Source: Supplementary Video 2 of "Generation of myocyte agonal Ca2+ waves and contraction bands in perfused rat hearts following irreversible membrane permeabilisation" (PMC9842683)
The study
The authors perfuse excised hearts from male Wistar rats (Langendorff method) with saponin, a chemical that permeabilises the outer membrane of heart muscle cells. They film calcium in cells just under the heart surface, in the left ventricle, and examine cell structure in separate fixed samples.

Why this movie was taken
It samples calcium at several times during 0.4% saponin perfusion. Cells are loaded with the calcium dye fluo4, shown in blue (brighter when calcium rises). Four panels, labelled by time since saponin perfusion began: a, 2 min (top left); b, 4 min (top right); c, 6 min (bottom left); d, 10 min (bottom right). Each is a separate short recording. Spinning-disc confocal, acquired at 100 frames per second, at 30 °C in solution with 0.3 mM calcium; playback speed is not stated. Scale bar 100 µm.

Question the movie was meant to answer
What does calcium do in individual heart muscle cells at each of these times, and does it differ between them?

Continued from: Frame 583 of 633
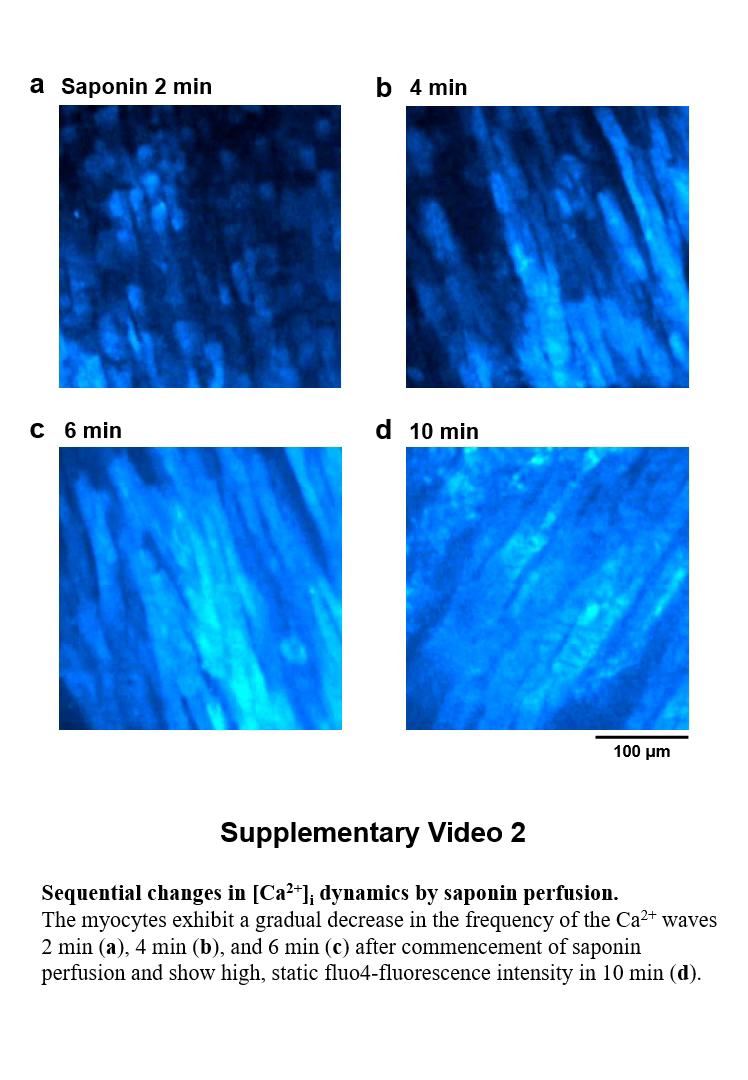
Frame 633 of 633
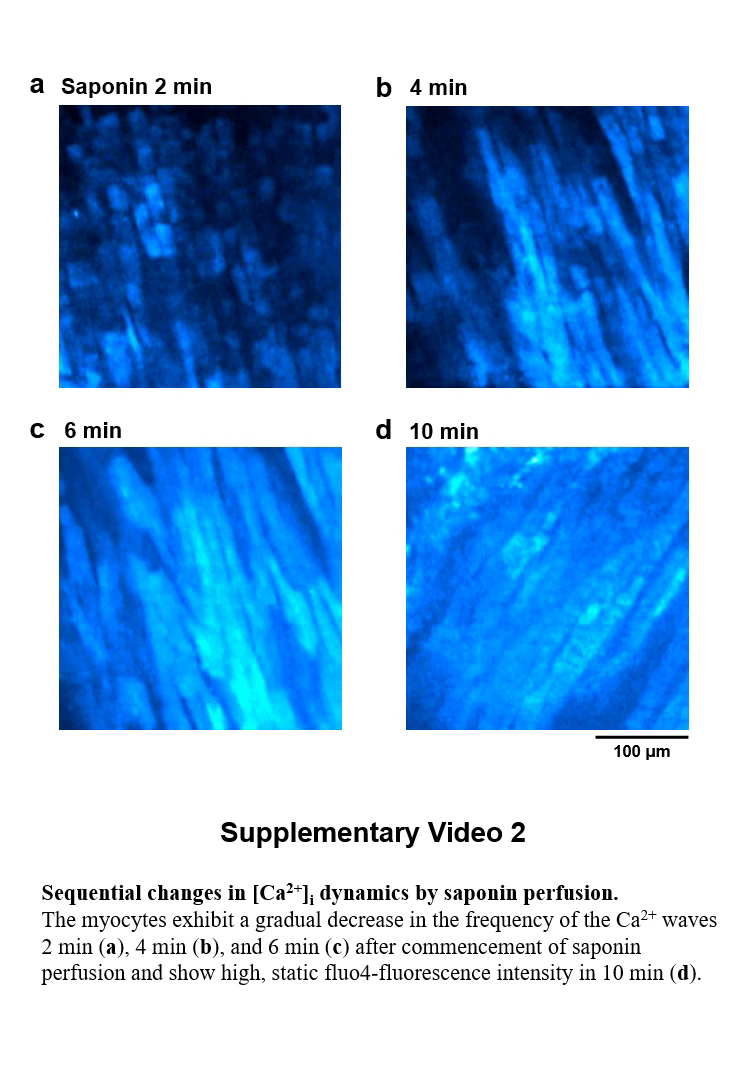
The 4 min myocytes show where the opposing wave starts. A small round focus, about 15 µm wide, ignites partway along the long myocyte, lengthens within a few frames, and its front climbs roughly 60 µm. Meanwhile the ragged front in the neighbours travels the other way, and a patch relights near its origin after about 36 frames. Separate SR sites therefore drive these cells, though loose coupling within the neighbouring group remains possible.

At 6 min the small patch was the start of a full wave: within ten frames it fills a strip about 130 µm long, the width of one cell, which stays raised for tens of frames before fading. Neighbouring cells light later, before this recording restarts near frame 628. The 10 min cells stay raised without waves for the whole recording, about 155 frames, and their cross-bands persist unchanged, so contracture remains possible. The 2 min panel is a replay.

Together, the recordings fit SR release and clearance becoming slower, then failing, as calcium entry probably overwhelms removal. They cannot show whether an emptied SR, inactivated release channels or near-saturated dye explains the final stillness.

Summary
Heart muscle cells keep calcium waves going by releasing calcium from the sarcoplasmic reticulum (SR), clearing the cytosol and recovering. Saponin probably adds calcium entry through the damaged outer membrane. Each panel is one recording of about 156 frames, then looped: 2 min from frame 1, 4 min from about 158, 6 min from about 316, 10 min from about 476. Before its start each is a held still, so stillness there is not physiology. At 2 min a stretch of cell fires about every 19 frames and stays raised about 10 frames. At 4 min it fires about every 36 frames and stays raised about 20. At 6 min about two fifths of the field never fires; the rest fires once or a few times, staying raised about 40 frames or more. At 10 min no waves appear in a whole recording, perhaps because entry exceeds removal and SR cycling has failed.

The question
Calcium behaviour differs clearly between the times: frequent, closely spaced waves at 2 min (frames 1–155), slower and longer-lasting waves at 4 min (158–313), sparse waves that fill single cells at 6 min (316–471, for example near 393 and 427), and unchanging signal at 10 min (476–631). All are unlike the control heart of Video 1, where the whole field rises together about every 31 frames. The ranking holds if all recordings play at the same speed; absolute rates are unknown because playback speed is not stated. At 6 min, stretches that fired twice did so about 70 frames apart, an underestimate because longer intervals do not fit. Different fields, contrast changes and possible dye saturation limit comparison of calcium levels. The movie cannot establish why cycling stops.

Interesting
First, elevation lasts longer as waves become rarer, while fronts move no more slowly: about 4, 6 and 7 µm per frame at 2, 4 and 6 min. Some fronts run over 100 µm at each time, so the short blocks at 2 min reflect close spacing (about 80 µm between fronts), not short travel. Clearance may fail before release does, and longer rest may make each release stronger. Fairly sure of the durations, less of the speeds, unsure of the cause. Test by following the same cells while measuring SR calcium and blocking SERCA.

Second, wave origins are stable. One 2 min site fires nine times, 15–23 frames apart, and between the first and second half of the recording travel direction reverses in only about 3% of the positions compared, at both 2 and 4 min. Local SR load or membrane leak may fix these sites. Fairly sure of the pattern. Test with longer, unlooped recordings and membrane-damage labelling.

Third, at 4 min a ragged front spans several neighbours while an adjacent long cell carries its wave the opposite way (frames 373–467, seen again in the replay). Gap junctions may link some cells, or their recovery may merely coincide. Fairly sure of the pattern, unsure of coupling. Test with gap-junction blockers and dye transfer.

